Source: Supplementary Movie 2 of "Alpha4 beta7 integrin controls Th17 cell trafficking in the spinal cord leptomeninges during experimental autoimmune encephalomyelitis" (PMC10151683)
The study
The authors use intravital microscopy in mice with experimental autoimmune encephalomyelitis (EAE, a model of multiple sclerosis, induced with MOG35-55 peptide) to ask which integrins act in the trafficking of myelin-specific Th1 and Th17 cells in the spinal cord leptomeninges.

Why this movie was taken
It tests local α4 integrin blockade on Th1 cells that have already left the vessels. Th1 cells polarized in vitro from 2D2 TCR transgenic mice were labelled with CMAC (blue) and injected intravenously at disease onset; two-photon imaging of the dorsal spinal subarachnoid space followed 48 h later, at disease peak. Vessels are green (70 kDa FITC-dextran). Left: before treatment ("Th1 CTRL"). Right: after 30 min of anti-α4 antibody (PS/2) applied to the exposed cord. Coloured lines in the last frame are cell tracks; the speed bar runs 0 to 0.2 µm/s (violet/blue slow, red fast). Stacks 70 µm deep (2.5 µm steps), every 35-40 s; no clock is printed and total duration is not stated. Scale bar 50 µm.

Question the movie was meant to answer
How do Th1 cells move in the spinal subarachnoid space before and after α4 blockade, and does their movement differ between the two?

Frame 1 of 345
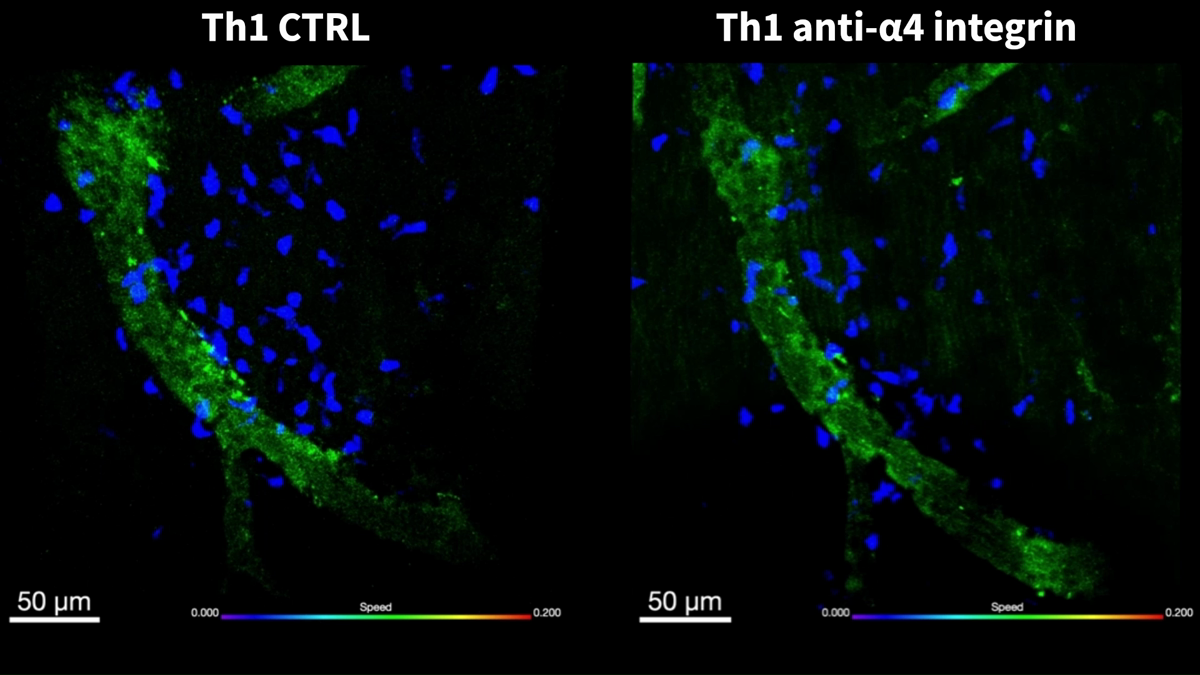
Th1 cells specific for myelin have already crossed the vessel wall and now occupy the subarachnoid space, the fluid-filled layer between arachnoid and pia. In EAE, such T cells are known to crawl among connective-tissue strands, pia and resident or recruited phagocytes, slowing where they recognise antigen. α4 integrin, paired with β1 as VLA-4, binds VCAM-1 and fibronectin. It is best known for arresting T cells on inflamed endothelium; the experiment asks whether cells already outside still need it to move, by blocking it locally with PS/2.

Before treatment, dozens of CMAC-labelled cells lie outside the dextran-filled lumen, mostly on one side of a large curved vessel, probably a venule. Many are elongated or carry short extensions, as expected of polarised, crawling lymphocytes, while others are rounder. Those overlapping the vessel could be inside, above or below it in this projection. Dextran stays largely within the vessel; bright specks along its wall may be perivascular phagocytes that have taken up leaked tracer.

After treatment, apparently around the same vessel, Th1 cells remain in the tissue and some are still elongated, so blockade has not emptied the space. They look somewhat sparser, but imaging depth or drift could explain that, and one frame cannot reveal speed.

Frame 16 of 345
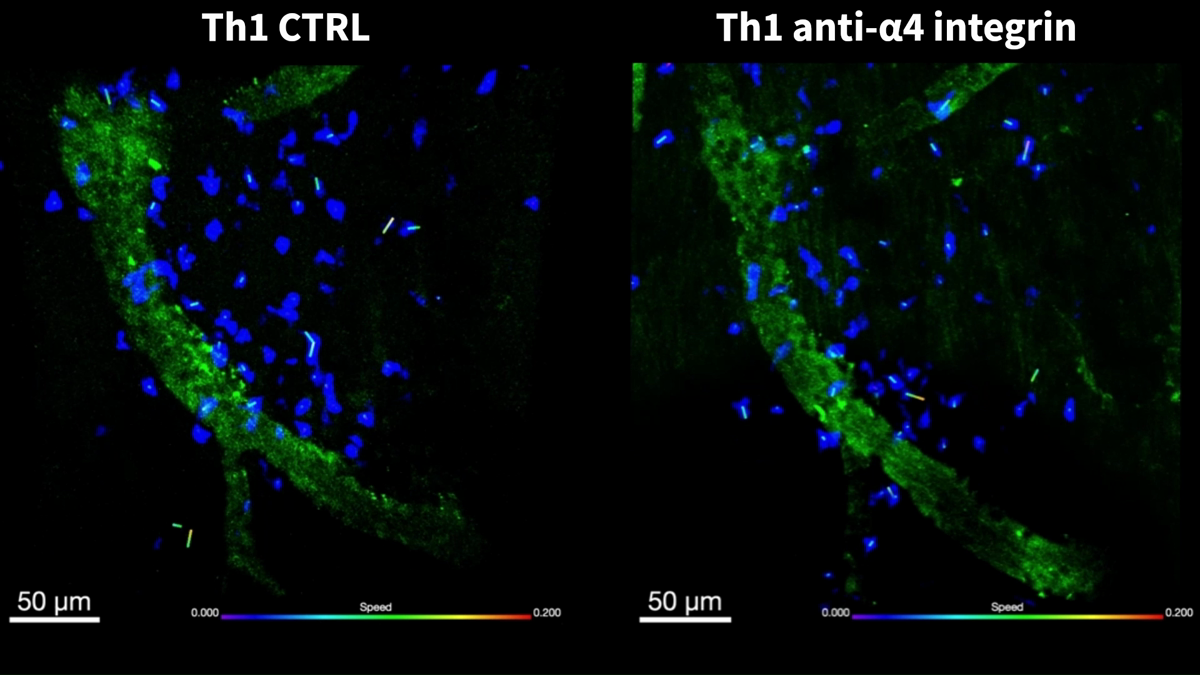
Th1 cells in the subarachnoid space are now moving in both conditions, but unevenly: many reshape almost in place while a few take steps of several micrometres. Before treatment, most CMAC-labelled bodies stay near their starting points, and the elongated cells beside the vessel bend or round up. This fits lymphocytes probing their surroundings, perhaps held by antigen-presenting phagocytes, which are not labelled here. A few cells travel farther. One sharply bent track lies along an elongated cell; it could mark a new leading edge, or only the cell's centre shifting as the body bends or touches a neighbour. Neighbouring tracks point in different directions while the vessel barely shifts, which argues against drift of fluid or tissue.

After PS/2, Th1 cells still take short steps, mostly at intermediate speeds, with one faster track beside the venule. Blocking α4 has therefore not abolished crawling; other integrins or weakly adhesive, actin-driven movement could support it. With only the first few track segments drawn, it is too early to say whether speed or persistence differs.

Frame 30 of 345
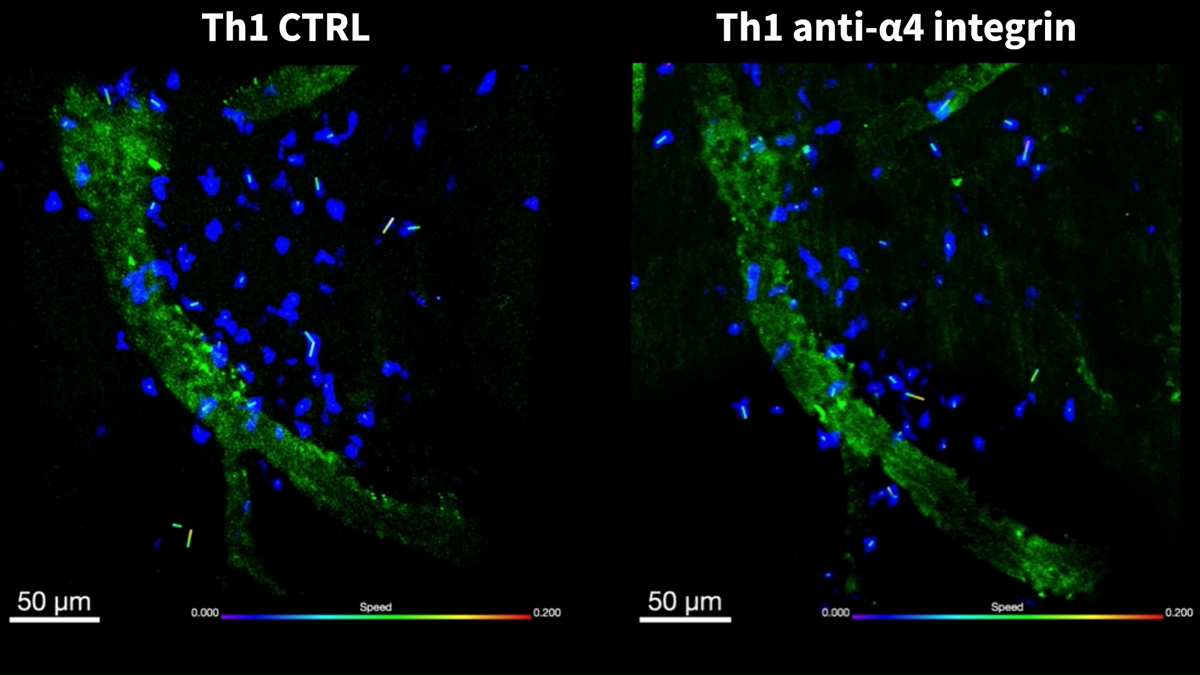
The Th1 cells show no visible change in position, outline or track in either condition. Even the fine texture of the dextran signal in the vessels looks the same, so this is one acquired time point held over several video frames. The stillness therefore doesn't show that the cells have arrested, or that PS/2 has stopped them. Crawling lymphocytes would be expected to change outline between successive stacks, and cells held by an antigen-presenting partner would still be expected to ruffle.

Any difference in speed or persistence between control and α4-blocked cells remains undecided until longer tracks accumulate.

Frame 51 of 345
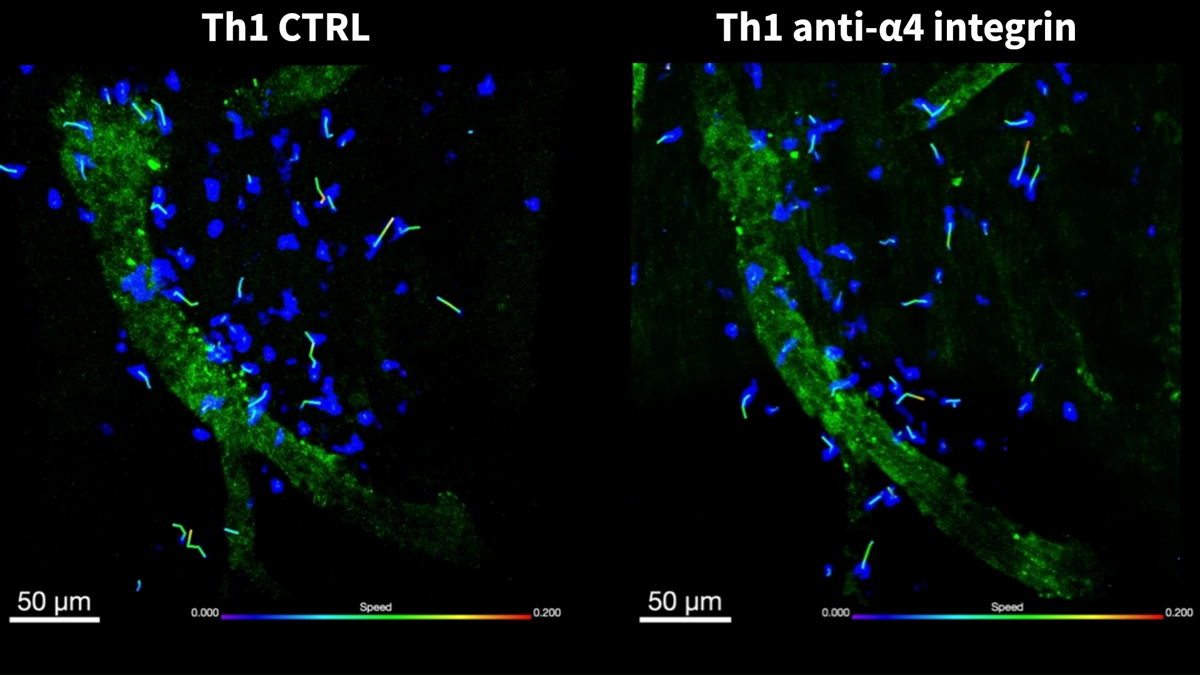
Th1 cells crawl on in both conditions, in short, uneven steps over two new time points separated by held frames. This supports the earlier reading that the stillness was not arrest.

Before treatment, a minority of cells make real displacements: one away from the venule leaves a nearly straight path of about 20 µm, and another moves and then turns sharply. Beside them, many cells, including the clump overlapping the vessel, only change outline. Such stop-and-go movement fits a mixture of searching cells and cells held by local contacts, possibly antigen-presenting phagocytes, but those partners are not labelled. The zigzag path among elongated cells has gained a step toward a lower body, yet a body stays at its first bend. Either one of two touching cells has moved on, or the tracking has switched between them.

After PS/2, some cells also leave fairly straight paths of up to about 20 µm, with their bodies at the leading ends, so α4 is not strictly required for polarised crawling. Both groups show mostly intermediate speeds with a few faster segments, and no clear difference is yet visible.

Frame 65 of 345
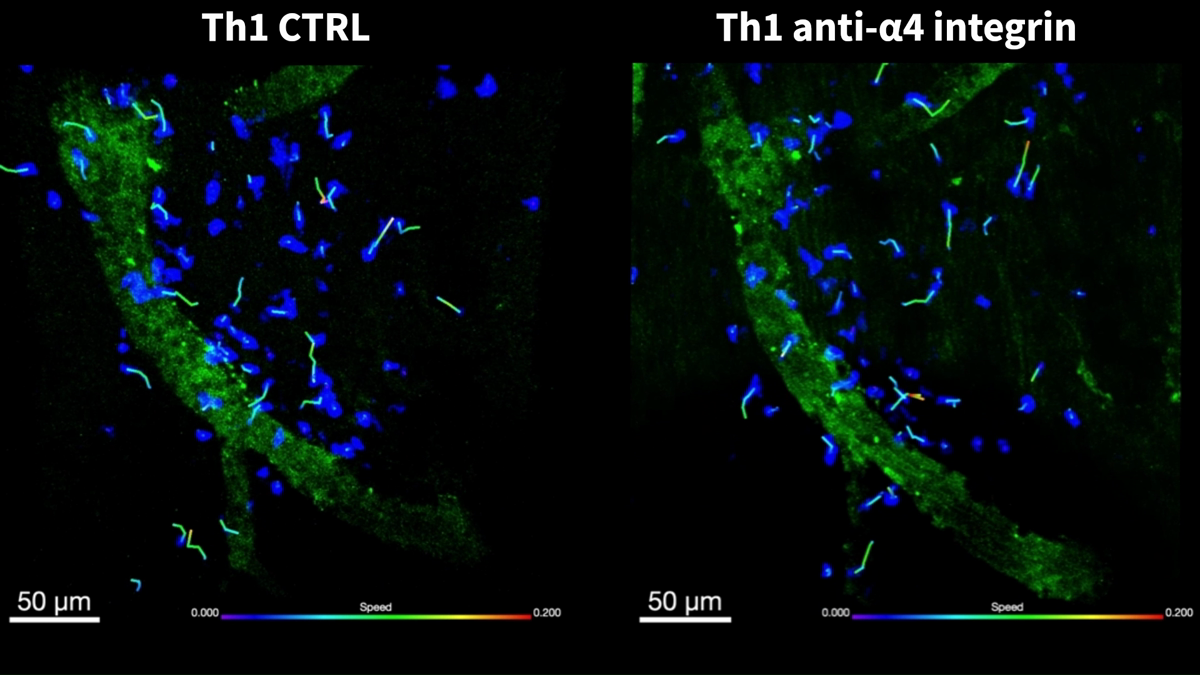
Th1 cells in both conditions advance by what looks like one more time point, and individual cells are changing pace. Before treatment, the cell that made the straight run of about 20 µm now adds only a short, slower step, its body stretched back along its path. Nearby, another cell turns back sharply. A third, beside the venule, extends its path toward the clump overlapping the vessel, though the projection cannot show whether they touch. This suggests that actin-driven polarity is repeatedly rebuilt as cells meet matrix or other cells, although chemokine or antigen cues could also turn or slow them.

After PS/2, cells likewise continue, turn or shorten: one away from the venule adds a bent segment, while some elongated bodies beside it become more compact. α4-blocked cells therefore still reorient as well as crawl. Cells that brighten or lose their visible body at a track's end may be changing depth, so the tracks miss some movement. No clear difference in speed has emerged.

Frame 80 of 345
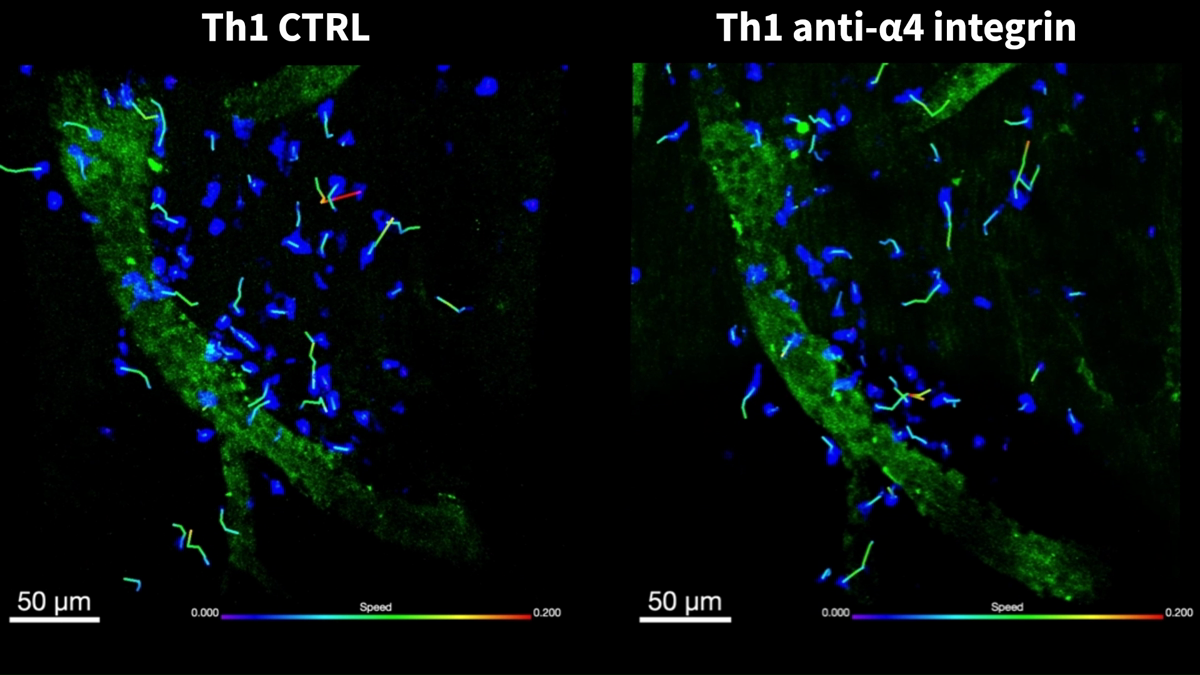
Th1 cells keep their stop-and-go movement through one more acquired time point, and a control track now shows the fastest step so far. Close to where a cell had turned back, that track adds a top-of-scale segment of about 17 µm, ending on a faint cell body. A lymphocyte that loosens its grip can lunge like this. The lengths and speed colours of plotted segments suggest roughly 1.5 min between positions, longer than one 35-40 s stack, so this step is near 0.2 µm/s (about 11 µm/min). That is brisk beside the mean of about 5 µm/min reported for Th1 cells in this space (PMC6813462), but plausible. Because a larger body stays near the start, the tracking may still have jumped between cells. Most control neighbours make only short, slow steps or change shape, and the clump over the venule persists, as if held locally.

After PS/2, some Th1 cells still advance at intermediate speeds: one below the venule lengthens its path with its body at the leading end, and another stretches farther along its track. α4-independent crawling therefore continues, probably through other adhesions or actin-driven squeezing. One exceptional control step does not establish a difference between the groups.

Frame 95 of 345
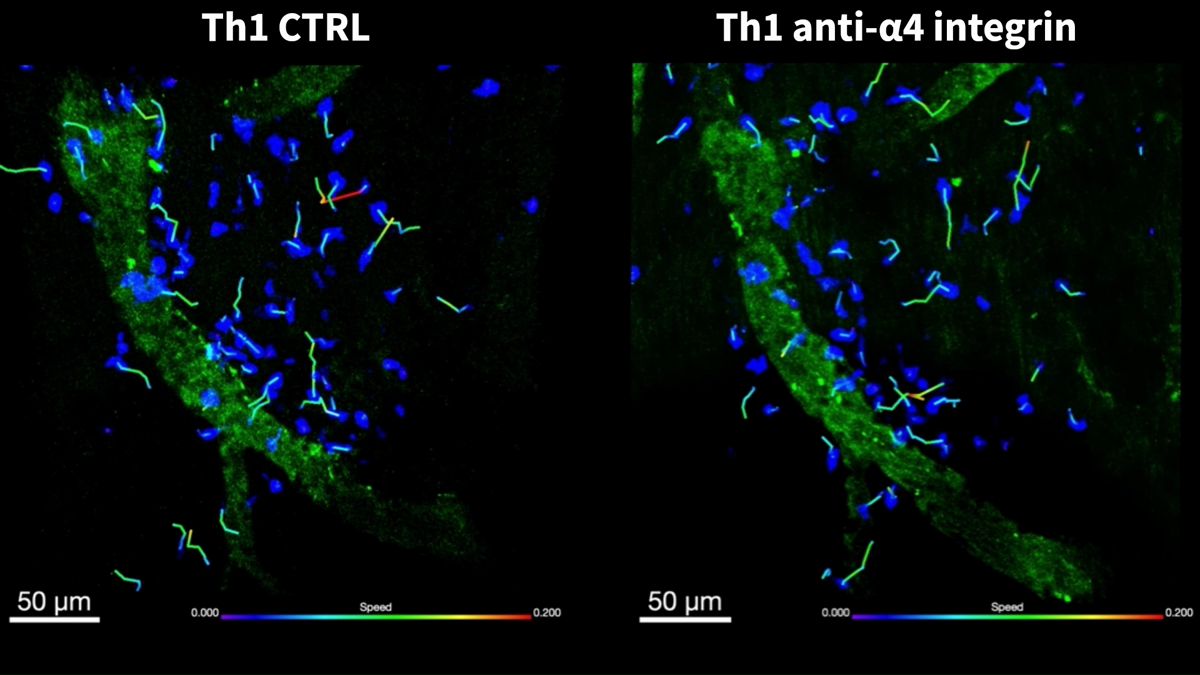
Th1 cells in both conditions take about one more step, with no general speeding up or arrest. Before treatment, the cell at the end of the exceptionally fast step is still visible but has added only a short, slow segment, while a larger cell stays near the start of that step. This fits either a brief lunge followed by re-attachment or a tracking switch between two cells, so it remains weak evidence for fast migration. Another control cell extends its zigzag path along the venule's outer edge, perhaps guided by perivascular matrix. Farther down, two crowded cells separate: one lengthens its path and the other moves aside, so not all close neighbours are held together. The clump over the venule persists.

After PS/2, cells beside the lower venule lengthen their paths, and a distant cell turns as it advances. Propulsion and steering thus continue despite treatment, probably through other adhesions or actin-driven squeezing. No clear group difference is visible.

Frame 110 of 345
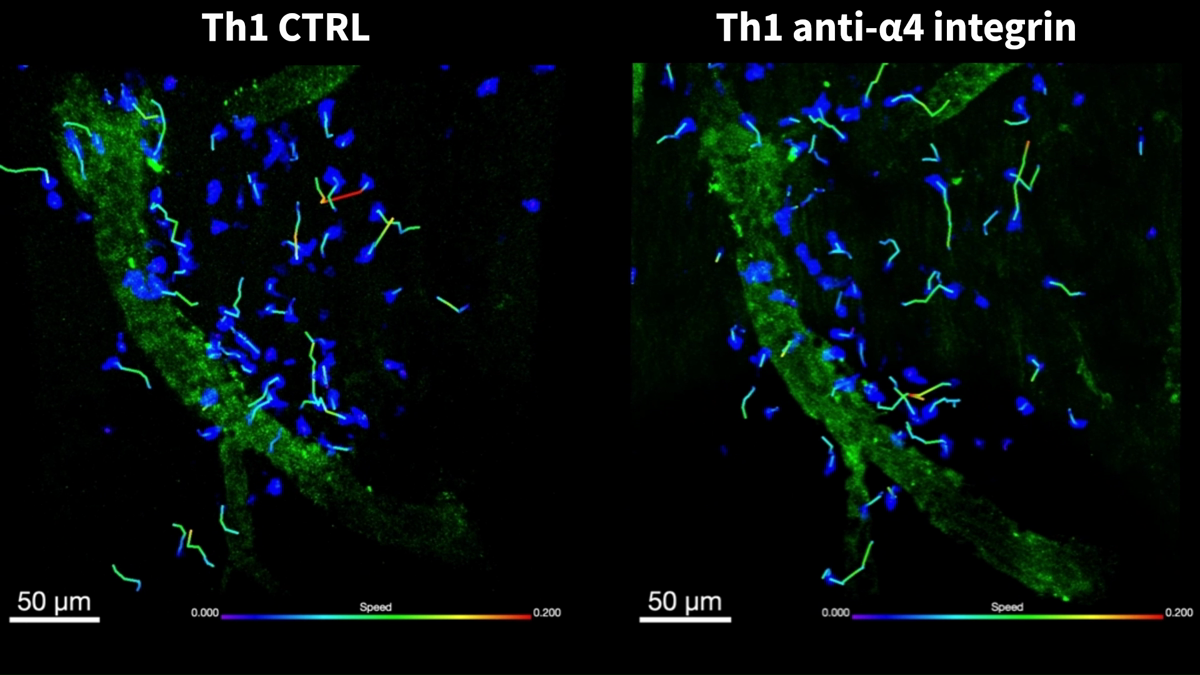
Th1 cells in both conditions take about one more step, and stop-and-go crawling continues without a general change of pace. Before treatment, the zigzag cell along the venule's outer edge adds another segment, so it is making net progress while repeatedly turning. A cell farther from the vessel continues past its faster step with a slower one, whereas the cell at the end of the exceptional track barely moves. Two neighbours near the upper vessel now overlap as a broad, irregular shape, which could be contact or crossing at different depths. The clump over the venule still holds its place.

After PS/2, one cell adds a bend at the front of its long, straight path and another advances with its body at the leading end. A more distant cell lengthens a bent track. These cells can therefore sustain and redirect polarity with α4 targeted, probably using other adhesions or confinement for traction. Differences in average speed or persistence still cannot be judged by eye.

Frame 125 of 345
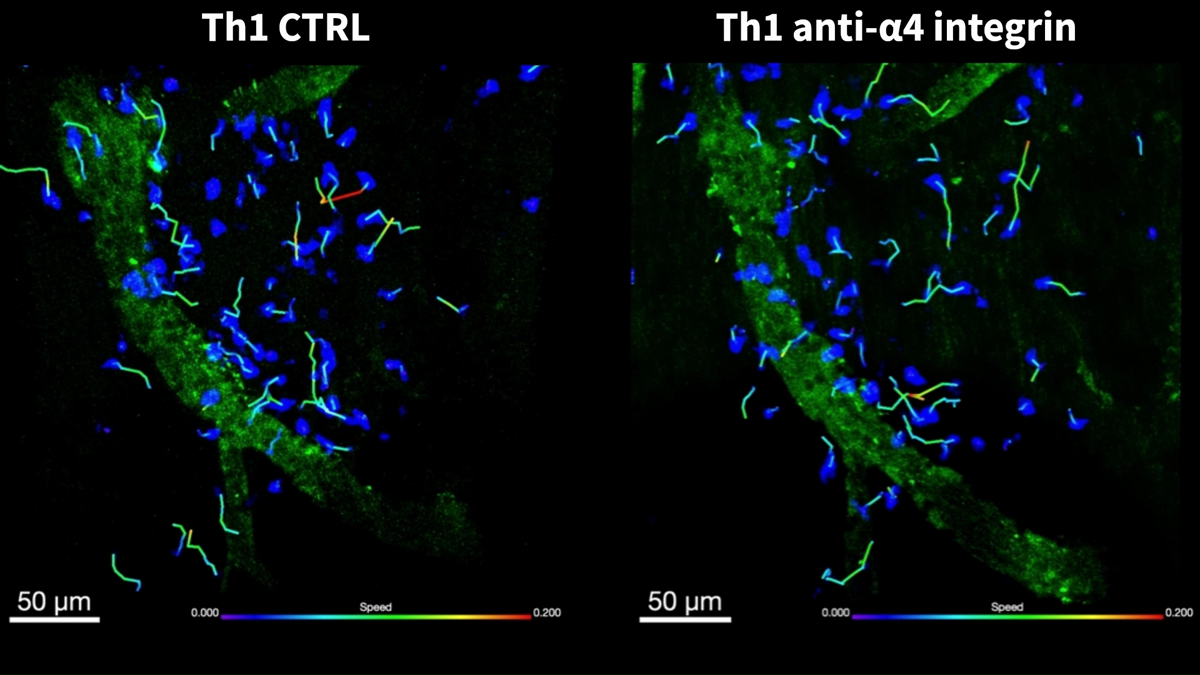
Th1 cells take about one more step in both conditions, and some of their close encounters prove short-lived. Before treatment, the broad, irregular shape near the upper vessel has resolved into separate bodies, so those cells were crossing or only briefly touching. Nearby, the cell at the front of the long curved path beside the venule now overlaps a dextran-bright spot it previously lay just short of. If that spot is a tracer-loaded perivascular phagocyte, this could be a T cell sampling an antigen-presenting partner, but neither its identity nor contact in depth is shown. The clump over the venule persists, so its cells seem more stably held.

After PS/2, one cell away from the venule adds a fairly straight step to its bent path, a more distant one moves farther along its track, and another path lengthens over the venule itself. α4-targeted cells thus keep moving forward at low to intermediate speeds, with no clear difference from control yet.

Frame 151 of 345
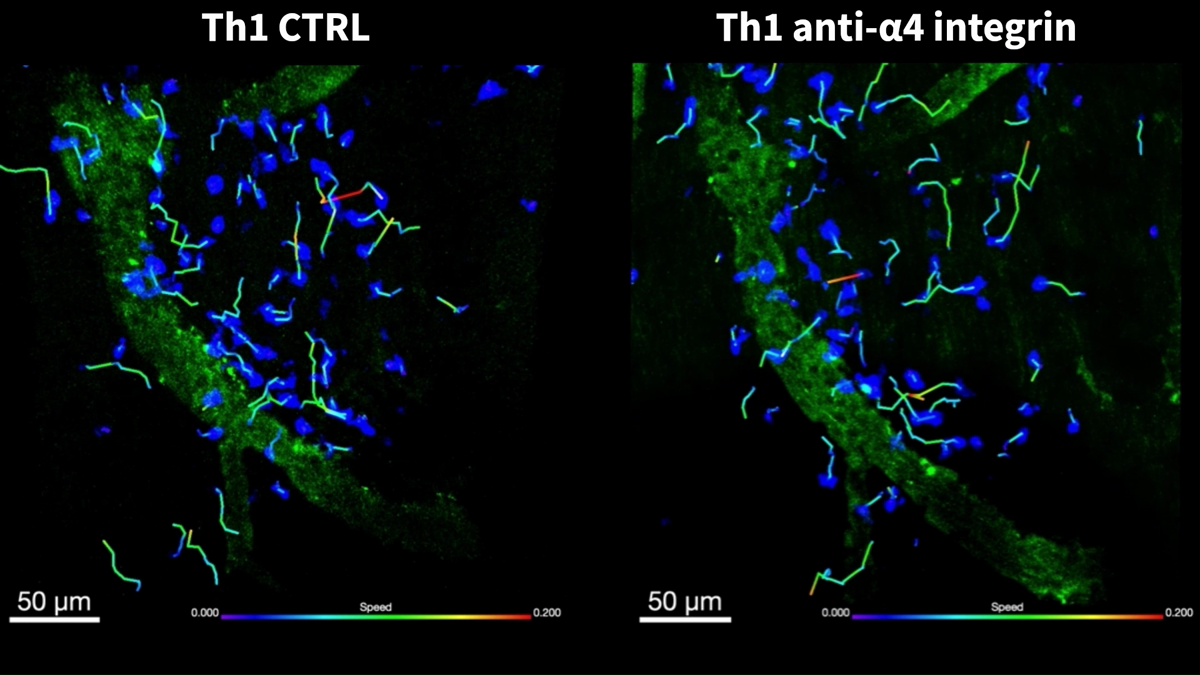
Th1 cells keep their stop-and-go crawling through two more steps, and longer moves now appear in both conditions. Before treatment, a cell on the venule's opposite side leaves a fresh step of about 15 µm, its body fading at the end, perhaps as it changes depth. The cell at the end of the exceptional track finally moves on in a new direction. The cell at the dextran-bright spot has stayed beside it while reshaping, strengthening the case for a local hold, though not for an antigen-presenting partner.

After PS/2, a near-maximal-speed step of almost 20 µm appears beside the venule, with no earlier path, so a tracking switch is possible. Other α4-targeted cells turn or lengthen their paths, including one over the venule, so no clear slowing is visible.

